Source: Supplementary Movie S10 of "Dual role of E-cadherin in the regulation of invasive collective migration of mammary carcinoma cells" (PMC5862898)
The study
The authors examine how 4T1 cells, a metastatic mouse mammary carcinoma line, migrate and invade, and what the cell-cell adhesion molecule E-cadherin does in this, using cultured cells and mice.

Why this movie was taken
It is a culture assay pairing cancer cells with stromal cells. Cancer cells and mouse embryonic fibroblasts (MEF) were grown to confluence in two parallel compartments of a silicone insert on a fibronectin-coated dish; the insert was then removed, leaving a cell-free gap. Top row: control 4T1 cells ("4T1 con"); bottom row: 4T1 cells with E-cadherin knocked down by shRNA ("4T1-shEcad"). Yellow: GFP in the cancer cells, starting at left. Magenta: RFP in the fibroblasts, starting at right. Each row appears to be two adjoining fields joined at a vertical seam. 10x objective, one frame every 15 min, printed clock 0 to 4005 min (66.75 h). The printed scale bar reads 50 µm (the legend says 10 µm).

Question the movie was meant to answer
How do the positions of the cancer cells and fibroblasts change over time after the insert is removed, and does this differ between the two rows?

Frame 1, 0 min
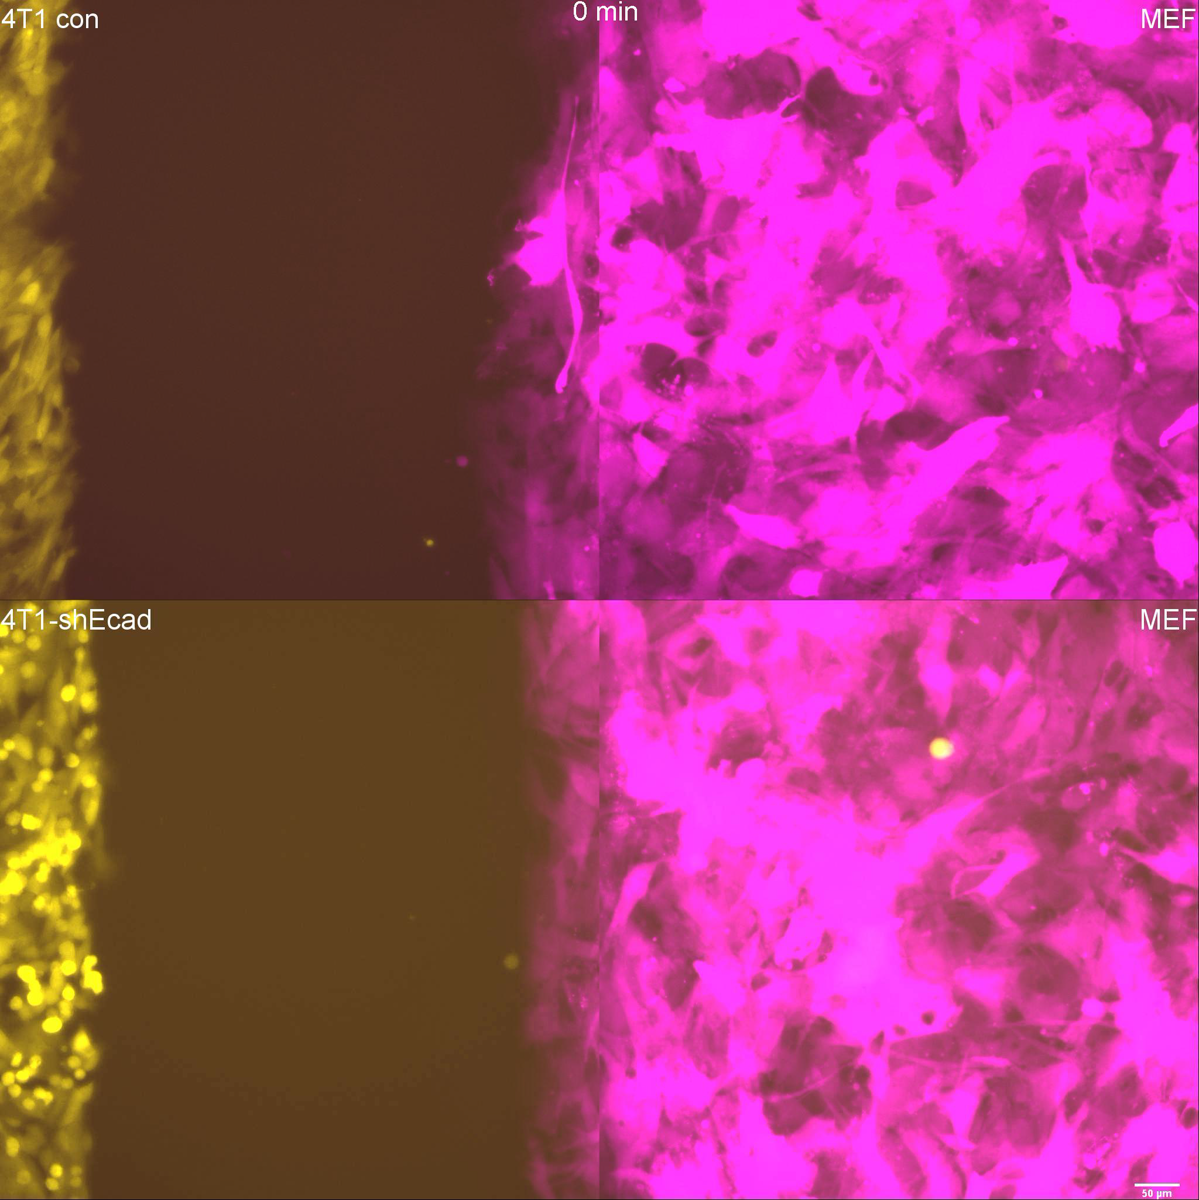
Two populations that meet in a breast tumour, carcinoma cells and stromal fibroblasts, face each other here across open fibronectin. 4T1 cells are metastatic but keep E-cadherin, whose extracellular domains bind neighbouring cells and whose catenins link those contacts to actin, so a sheet can advance cohesively. Fibroblasts normally crawl as elongated, individually polarised cells on integrin adhesions, and fibroblasts often turn away on collision (contact inhibition of locomotion). Removing the insert gives both populations a free edge, where cells would be expected to extend lamellipodia into the space. The experiment asks how each front moves, what happens when they meet, and whether losing E-cadherin changes the outcome.

Neither population has yet invaded: both fronts keep the fairly straight edge left by the insert, across a gap of roughly 450 µm by the printed bar, a plausible size given the cells. Control 4T1 cells form a packed sheet of mostly elongated cells. The knockdown layer carries many round, intensely GFP-positive cells, perhaps weakly attached, dividing or dying; one frame cannot tell. MEFs are spread and overlapping, with very uneven RFP levels. One round GFP-positive cell already lies over the MEFs in the knockdown row, probably a stray rather than an invader.

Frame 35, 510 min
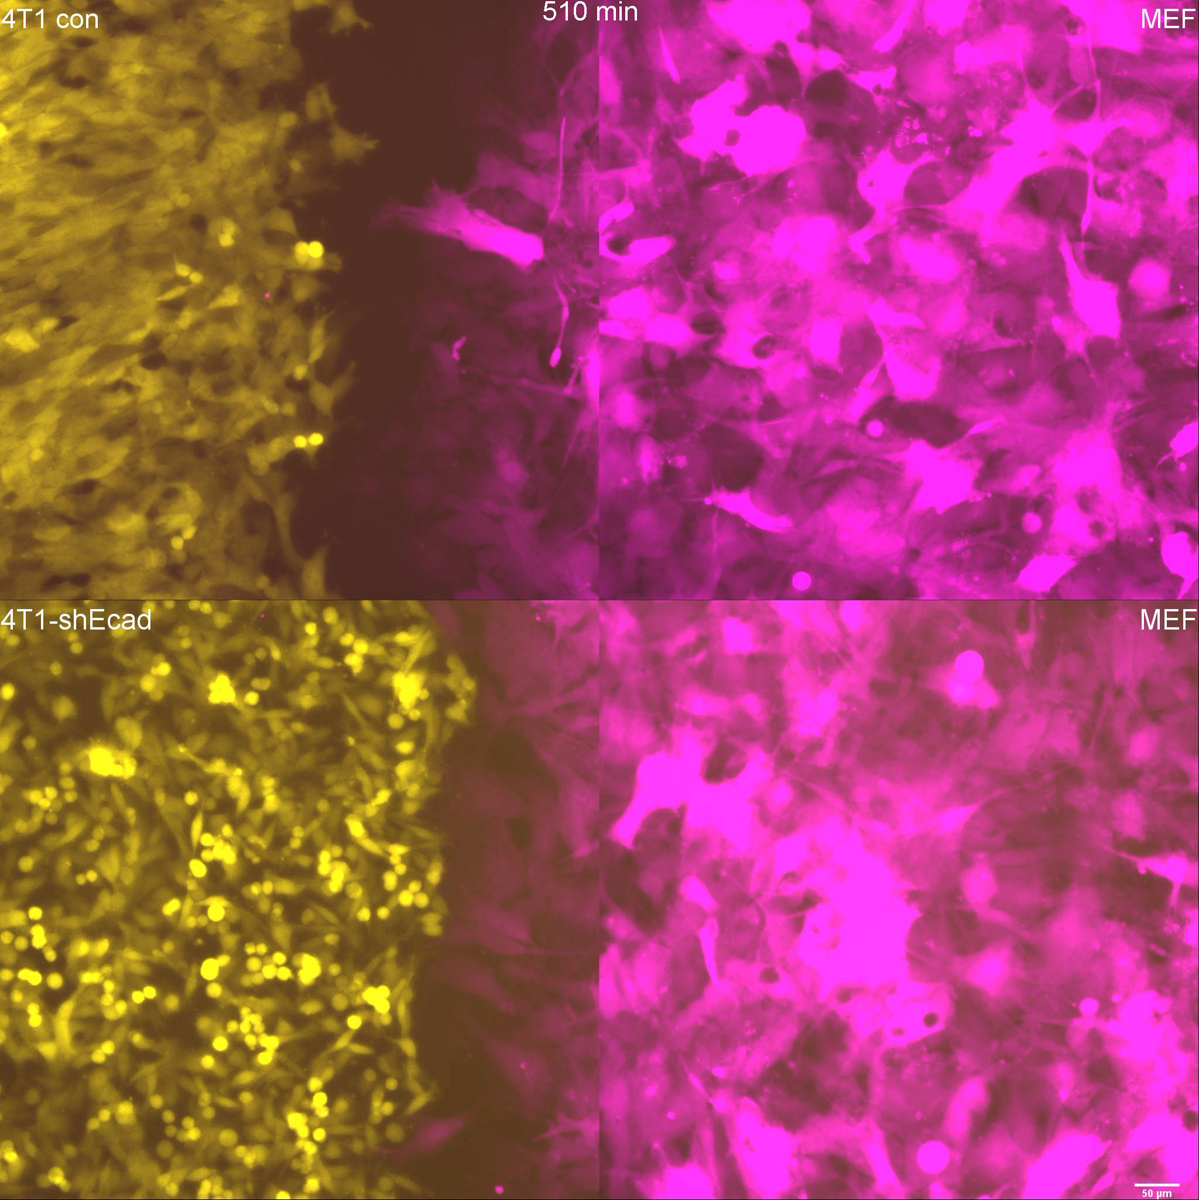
Both cancer cell populations migrate into the gap much faster than the fibroblasts, and the knockdown cells lead. By the printed bar, the control front gained about 300 µm and the knockdown front about 390 µm, while the MEF edge advanced roughly 60 to 90 µm. This is mostly crawling, since 8.5 h is too short for division to supply so many cells, though bright round pairs at the control edge probably just divided.

Control cells advance as a sheet, as expected with cadherin junctions intact, although their leading rows loosen and a few cells reach out ahead. Knockdown cells travel as loosely packed, separate spindles, consistent with weakened adhesion, yet still as a broad front, probably because crowding behind and free fibronectin ahead bias their crawling. Their round cells increase about in step with the area the layer covers, so they travel with it or form within it, cause still unclear.

MEFs spread forward, one polarising a broad protrusion into the control gap. The knockdown front slowed as it neared them and now almost touches, whereas control cells still face open space. The stray cell over the MEFs has disappeared, which fits a loosely attached stray better than an invader.

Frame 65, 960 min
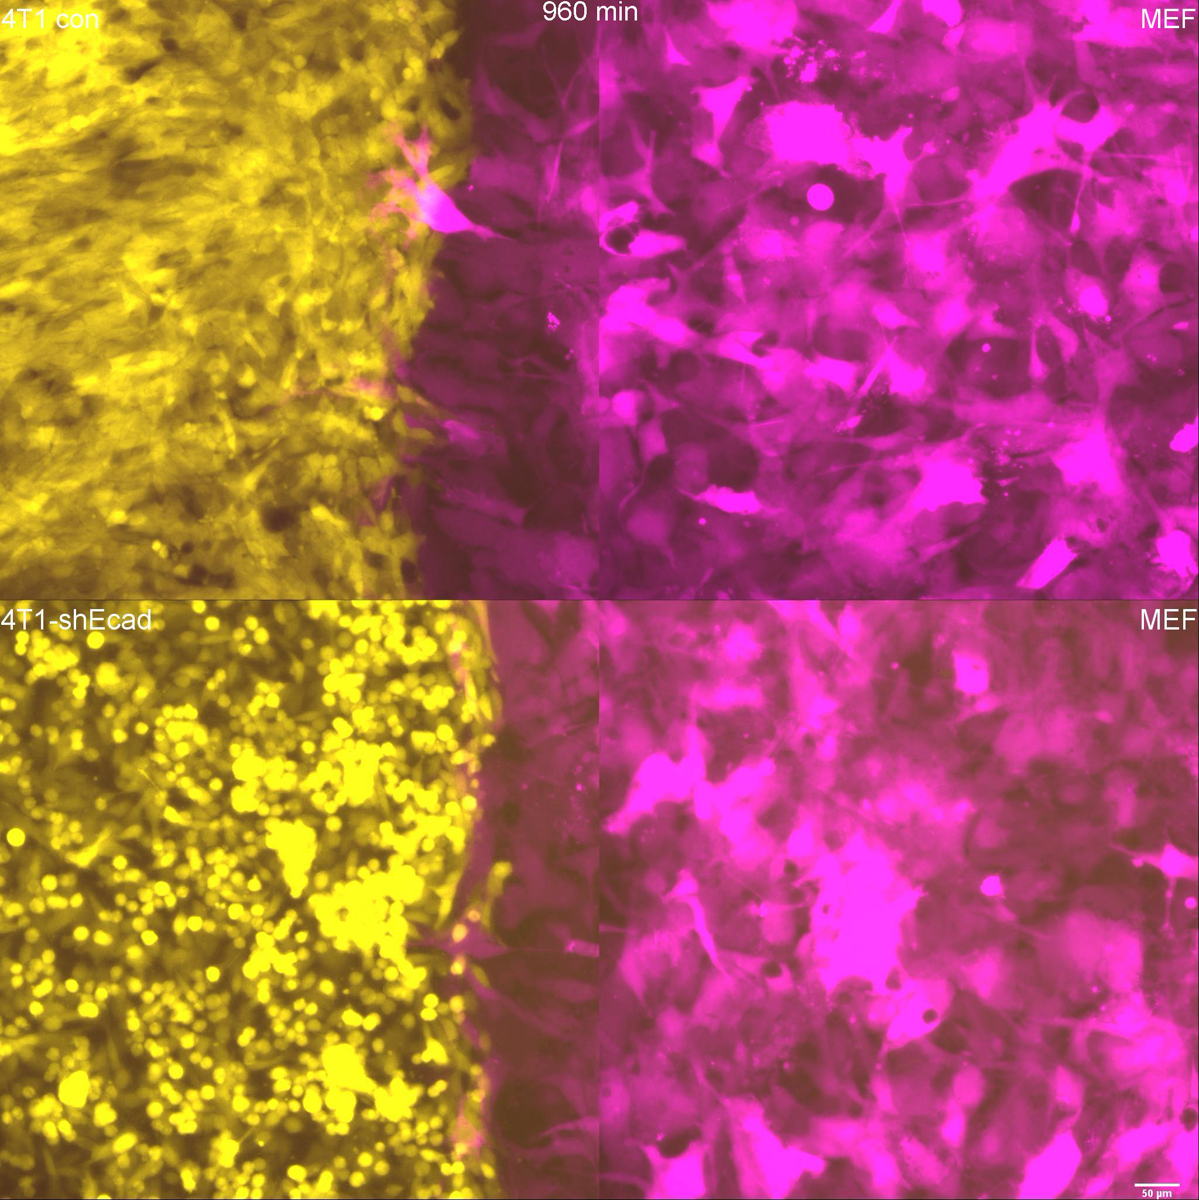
Both gaps have closed, and each cancer front slows as its free space ends, but the fibroblasts answer the two fronts differently. The knockdown front, touching MEFs early in this interval, gained only about 55 µm. Control cells crossed their remaining space, met MEFs around 735 to 810 min and gained about 130 µm in all, cutting the knockdown lead from roughly 130 to 55 µm. Lost free space and contact with MEFs could both act as the brake.

MEFs at the control border do not stop on contact: their edge moves on by about 50 µm, and the polarised MEF's broad front breaks up into branched protrusions that overlap cancer cells, above or below unresolved. Fainter MEFs also send thin processes into the sheet. The foremost MEFs facing knockdown cells gain almost nothing, while those behind close up. There, border cancer cells lie lengthwise along the interface, interleaved with thin MEF processes, and a few sit just beyond it.

Behind that border, round knockdown cells increase and pile into bright clusters. Probably proliferation and crowding against a stalled front push weakly attached cells up off the layer, though mitosis and death may contribute. Control cells stay spread, their GFP brightening as the sheet densifies or expression rises.

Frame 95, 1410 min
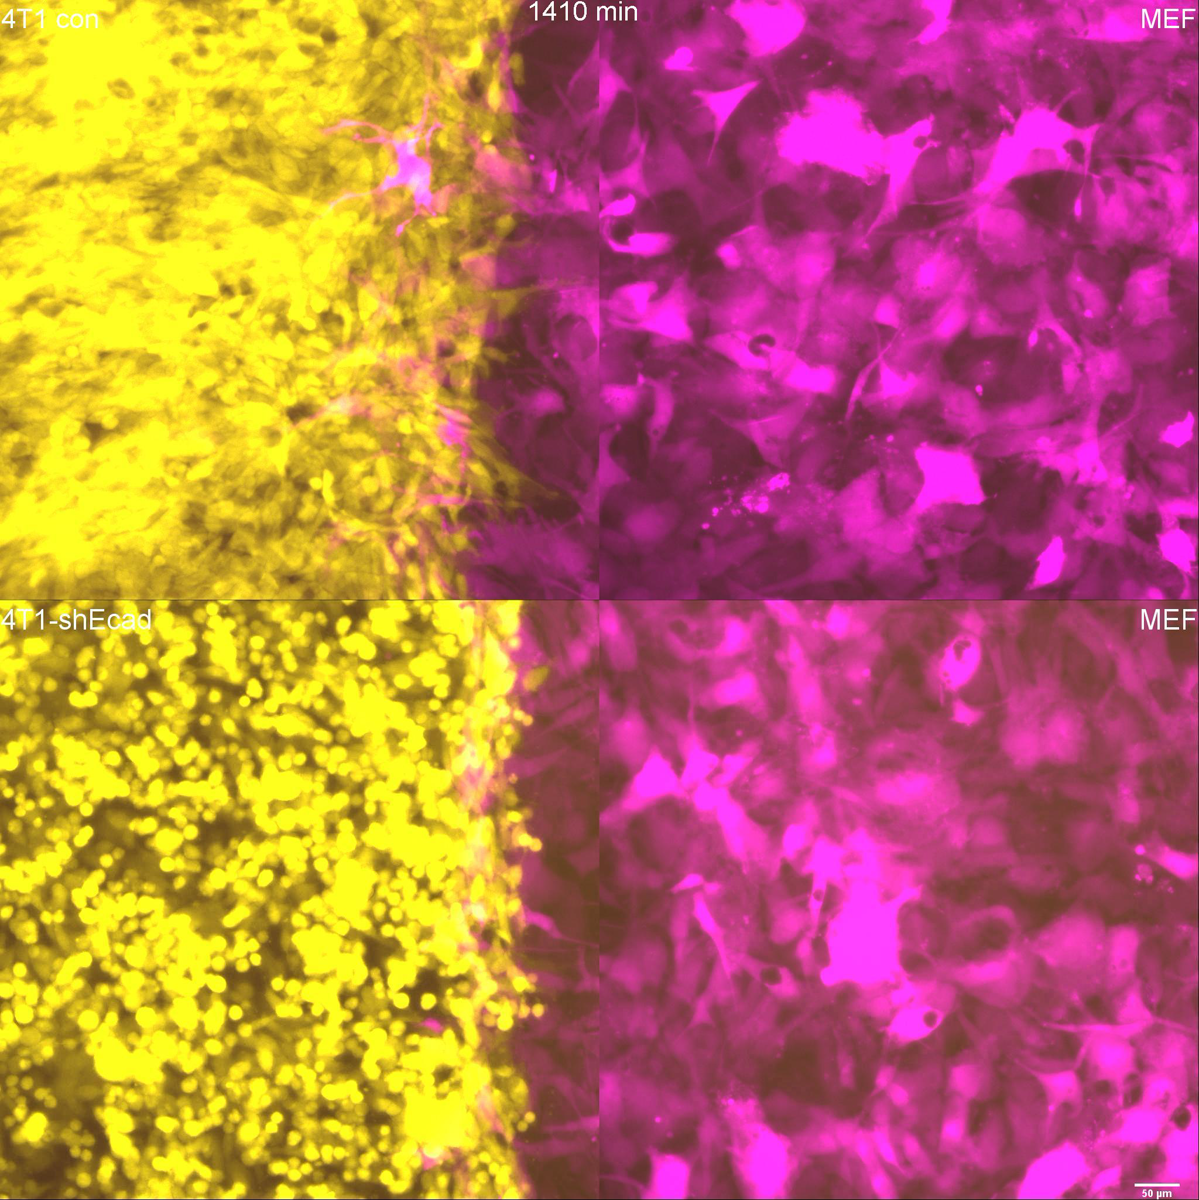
The heterotypic border becomes a zone of mutual overlap, and border fibroblasts change shape inside it: broad, flat MEFs give way to thin, branched, star-shaped ones where cancer cells overlap them. Contact or crowding probably strips them of spreading area. Control cells gained roughly 85 µm, mostly in the second half of the interval, and knockdown cells about 45 µm, so the control sheet has nearly caught up. MEFs farther back hold their positions, so the fibroblast layer is not pushed back as a block; cancer cells probably slide over, under or between the border MEFs, or compress them.

Intermixing runs both ways in the control row. Several MEFs extend about 40 µm further into the carcinoma sheet, and the branched MEF's body crawls about 30 µm in as the cancer front passes it, while thin cancer processes reach out among the MEFs. The overlap is now about 190 µm wide, so intact E-cadherin does not prevent it. In the knockdown row the MEF edge stays put and the mixed band is only about 90 µm wide, with round cells gathering along it.

Clusters of round knockdown cells reshuffle between frames, supporting weak attachment above the layer; retained GFP suggests many still have intact membranes. Control GFP keeps brightening, consistent with crowding by proliferation or rising expression.

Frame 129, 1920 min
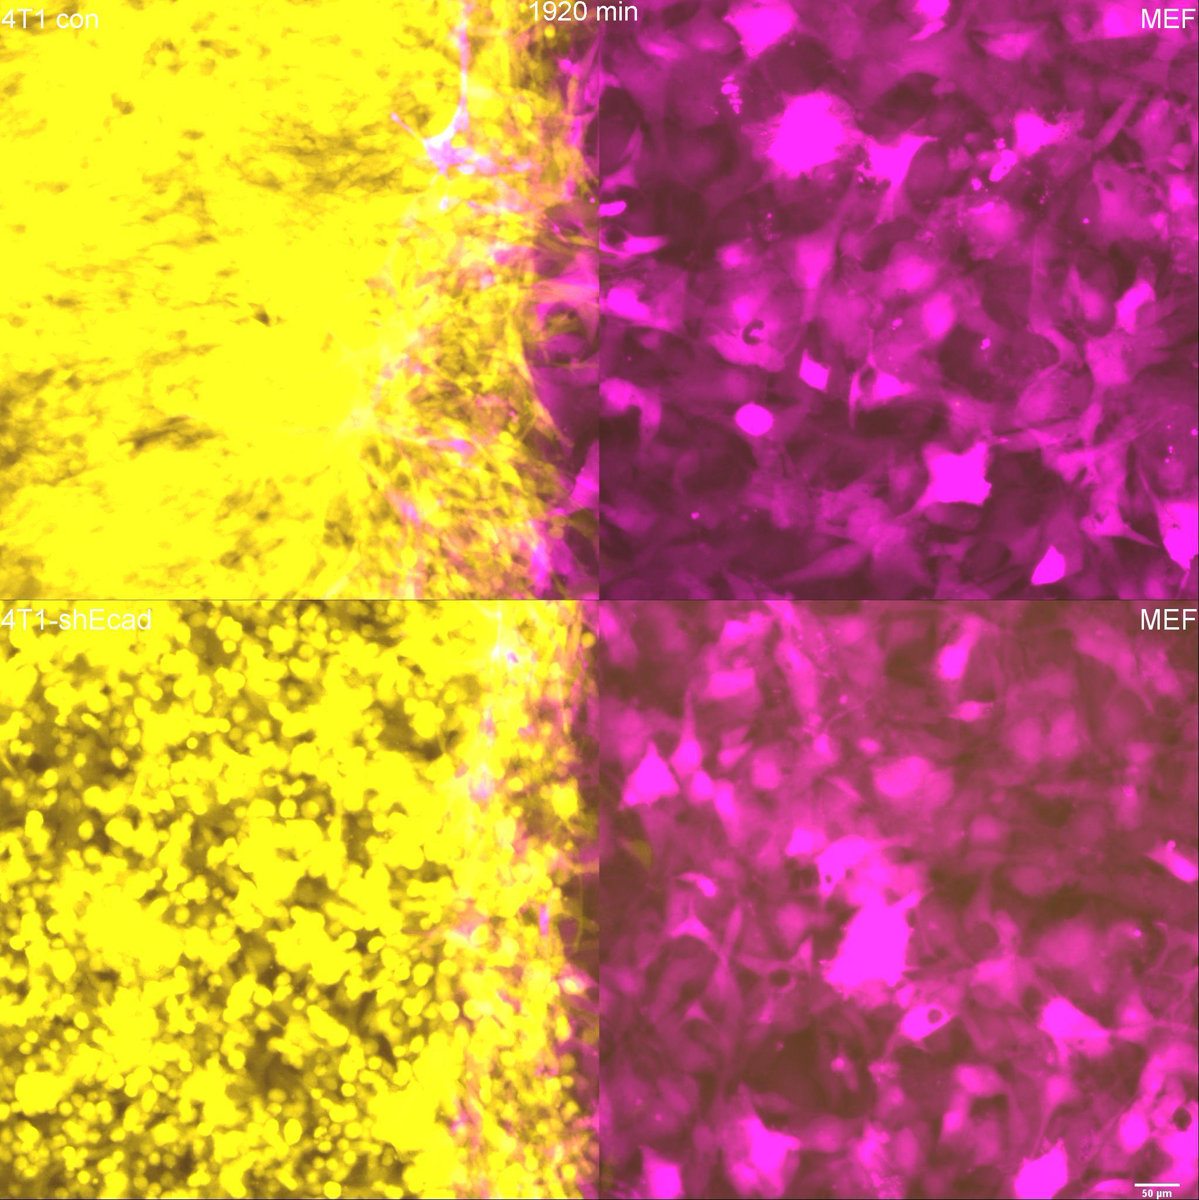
Both carcinoma populations keep invading fibroblast territory, and losing E-cadherin still gives no clear advantage. Knockdown cells gained roughly 70 to 80 µm, more than in the previous interval, and control cells about 50 to 90 µm depending on position. Both creep steadily, several times slower than over open fibronectin. MEFs farther back again stay in place, so cancer cells are probably threading through or overlapping border fibroblasts, perhaps compressing some, rather than pushing the layer back.

The knockdown row's mixed band, narrow before, has widened to roughly 150 µm, with MEF fragments and processes scattered through it. Control cells bend around a large spread MEF, leaving a notch, so individual fibroblasts can locally obstruct the front.

The branched MEF reverses course, moving about 50 µm with the cancer front and stretching a long process along the interface; it may be turning or being carried by the sheet. Behind the borders, control GFP saturates and knockdown round cells merge into larger clumps, consistent with continued crowding.

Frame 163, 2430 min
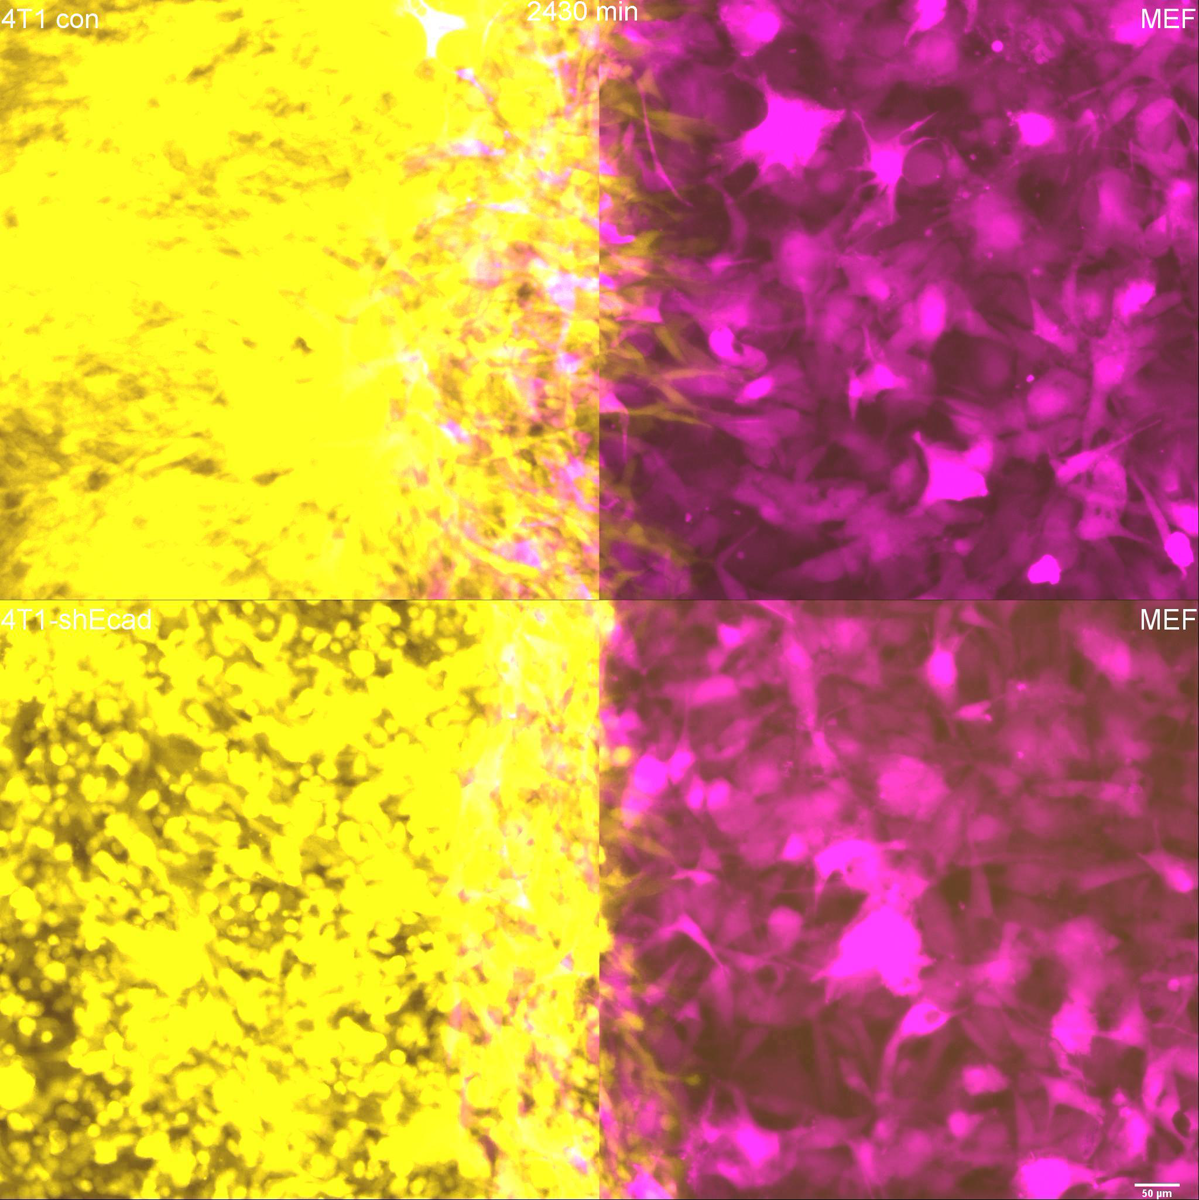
Carcinoma cells push deeper into fibroblast territory, and control cells now do so somewhat faster, so intact E-cadherin is not holding them back here. Their front gained roughly 85 to 100 µm, most at the former notch, which filled as cells overran or bypassed the large MEF. By about 2055 min, slender GFP-positive cells or processes already fan out ahead between MEFs, and they lengthen steadily. The knockdown front gained about 60 to 70 µm; it sends out similar but shorter and fewer extensions and stays blunter. Both fronts seem to pause near 2000 to 2150 min as they enter the adjoining field, where GFP is recorded more dimly, so that pause and the later speed-up need not be biological.

Distant MEFs hold position and those just ahead of the control front drift about 10 to 20 µm toward the carcinoma, again favouring infiltration over bulk displacement. The branched MEF shortened its long process and travelled roughly 130 µm along that process's direction, sideways to the advance, while the front left it behind. Active crawling now seems likelier than being carried by the sheet.

GFP increasingly fills the knockdown mixed band, but the RFP signal alone shows thin, branched MEFs still there, spread over about 220 µm against about 330 µm in the control row. Round cells remain abundant behind it.

